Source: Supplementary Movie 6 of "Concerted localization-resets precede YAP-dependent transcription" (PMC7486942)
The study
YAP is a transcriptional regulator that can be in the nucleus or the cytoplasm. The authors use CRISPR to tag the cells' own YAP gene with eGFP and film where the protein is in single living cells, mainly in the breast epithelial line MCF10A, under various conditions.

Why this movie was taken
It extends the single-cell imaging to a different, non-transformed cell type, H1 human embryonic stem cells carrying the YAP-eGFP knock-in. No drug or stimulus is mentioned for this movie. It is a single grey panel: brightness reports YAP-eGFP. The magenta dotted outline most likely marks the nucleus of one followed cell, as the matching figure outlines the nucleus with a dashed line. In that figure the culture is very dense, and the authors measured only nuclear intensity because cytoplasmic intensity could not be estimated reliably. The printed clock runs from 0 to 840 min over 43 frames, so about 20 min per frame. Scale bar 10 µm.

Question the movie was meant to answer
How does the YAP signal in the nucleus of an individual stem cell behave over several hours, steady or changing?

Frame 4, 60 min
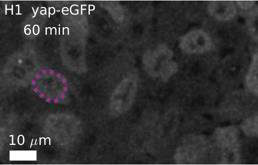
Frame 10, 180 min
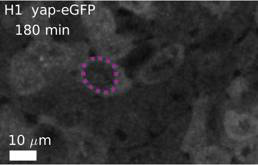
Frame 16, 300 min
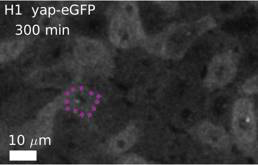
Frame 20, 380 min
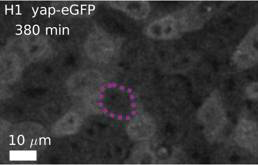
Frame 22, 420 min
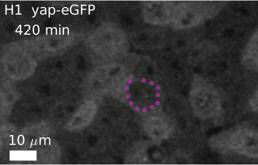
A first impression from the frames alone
Nuclear YAP in one unstimulated stem cell falls, refills, falls and refills over hours, then plateaus. Seen: the outlined nucleus starts among the YAP-containing nuclei and is a dark oval by 160-200 min, with a brighter cytoplasmic crescent beside it. It refills by 300 min, is dark again at 360-460 min, and climbs back by 560 min. The rest of the sheet stays flat or brightens slightly, so bleaching is unlikely. Known: YAP shuttles continuously, so nuclear level reports import against export as well as total protein. Inference: this cell switches between two import/export balances with no added trigger and no regular period. Either a noisy upstream input (Hippo, tension, a neighbour event) or a slow feedback could do this. The crescent in the first trough favours relocation over loss of protein; the second trough lacks a clear crescent and could include low total YAP.

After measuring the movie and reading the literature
Nuclear YAP fluctuates in one stem cell
In one untreated human stem cell the nuclear signal of the gene regulator YAP falls, returns, falls again and returns over about nine hours; the change is real in the movie, and it is the very trace the authors published.

What is missing comes first. The movie has no DNA channel, no z-stack, no whole-cell YAP and no inert nuclear fluorophore, so relocation of YAP cannot be proven here. The claim below concerns 1 outlined H1 cell and 2 dips.

The dips are real in the pixels. With the magenta dots masked, nuclear grey falls from 66 to about 40 by 160 min, returns to 59 at 300 min, falls to 43-48 at 360-420 min and is back at 60 by 560 min, then holds near 56-61 until a final-frame drop. The swing is 28 grey levels against about 2 of plateau scatter. Field brightness does not follow it and sharpness is constant, so bleaching and whole-field focus are excluded. Correcting for outline area leaves the pattern: 45, 26, 44, 22, 52 thousand.

Its meaning is less secure. In trough 1 the dark nucleus sits beside a bright crescent, as relocation would give. In trough 2 bright neighbours press on the outline, so no cytoplasm can be assigned. Outline area anticorrelates with brightness (r=-0.50). The outline also jumps up to 6.9 um between frames, with overlap of only 0.27 at frames 17-18, inside the second fall. The signal starts falling just before that jump and goes on falling after it, and the authors tracked on SiR-DNA and checked tracks by eye, so a swap is possible but not favoured. I put relocation at about 80% for trough 1 and 60% for trough 2. A switch between two import/export balances, and any cause, are untested.

Movie 3's outlined MCF10A cell, 1 of 1, also dips twice; Movie 4 was not measured. One unoutlined H1 neighbour dims by hand-placed discs, in 7 of 8 later frames.

This is the paper's own result. Figure 3g plots this cell with both troughs, the refill and the plateau; values I read by eye from it match my trace at r=0.96. Figure 3h shows many H1 nuclei doing likewise, and the text and file description say so. The legend concedes that cytoplasm could not be measured. Supplementary Figure 2 counts pulses in MCF10A only. The nearest other paper I opened, PMC10616176, reports sporadic 2.4-2.7 h YAP pulses in mouse stem cells with population counts.

So the observation is confirmed, the explanation is partly supported, and nothing new remains. Whether trough 2 includes loss of total YAP is open.

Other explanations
Probabilities are for the main cause of trough 2; trough 1 in brackets. 
1. Tracking swap to a dark neighbour: 15% (5%). For: steps up to 6.9 um, overlap 0.27 at frames 17-18 within the second fall; trough level 43-48 is near the sheet median 44-45. Against: the fall begins before and continues after that step; the authors tracked on SiR-DNA and checked by eye. 
2. Z-motion, overlap or nuclear shape: 10% (8%). For: area r=-0.50. Against: area-corrected signal still halves twice; the authors describe three-plane masks for N/C, though not explicitly for this H1 nuclear-only trace. 
3. Change in total YAP: 12% (5%). For: no assignable crescent in trough 2. Against: a crescent in trough 1. 
4. Mitosis at 260-300 min: 2% (1%). For: small outline, bright specks. Against: no rounding or daughters seen. 
5. Bleaching or display scaling: 1% (1%). Field flat or rising.

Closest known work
Nearest: PMC7486942 (source, opened): the identical cell and trace. Nothing is left as new. 
PMC10616176 (opened, passages): endogenous SNAP-YAP in mouse ES cells shows sporadic nuclear YAP pulses of 2.4-2.7 h, about 1.5-fold, in 11% of naive and 36-51% of differentiating cells; not claimed to be oscillatory. Same: spontaneous hour-scale pulses in stem cells. Differs: mouse, differentiation, population counts, non-dynamic GFP control. 
PMC8767199 (opened, passages): mitotic reset of YAP in mouse embryos; its reference list gives Manning 2018 on Yorkie fluctuations, which I did not open. 
PMC6035388 (search abstract only): YAP1 localization changes with shape in migrating fibroblasts.

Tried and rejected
Bleaching, drift and defocus: rejected. Changing outline area as the source of the dips: rejected by background-subtracted area x mean. Division at the mid-peak: no daughters seen. 'The outline moves smoothly', which I first wrote from the crops: withdrawn after measuring the steps, so a track swap stays possible. Crescent in trough 2: inconclusive. Neighbour discs as a steady control: inconclusive, hand placement too noisy. Search for fly Yorkie fluctuations did not return the paper.

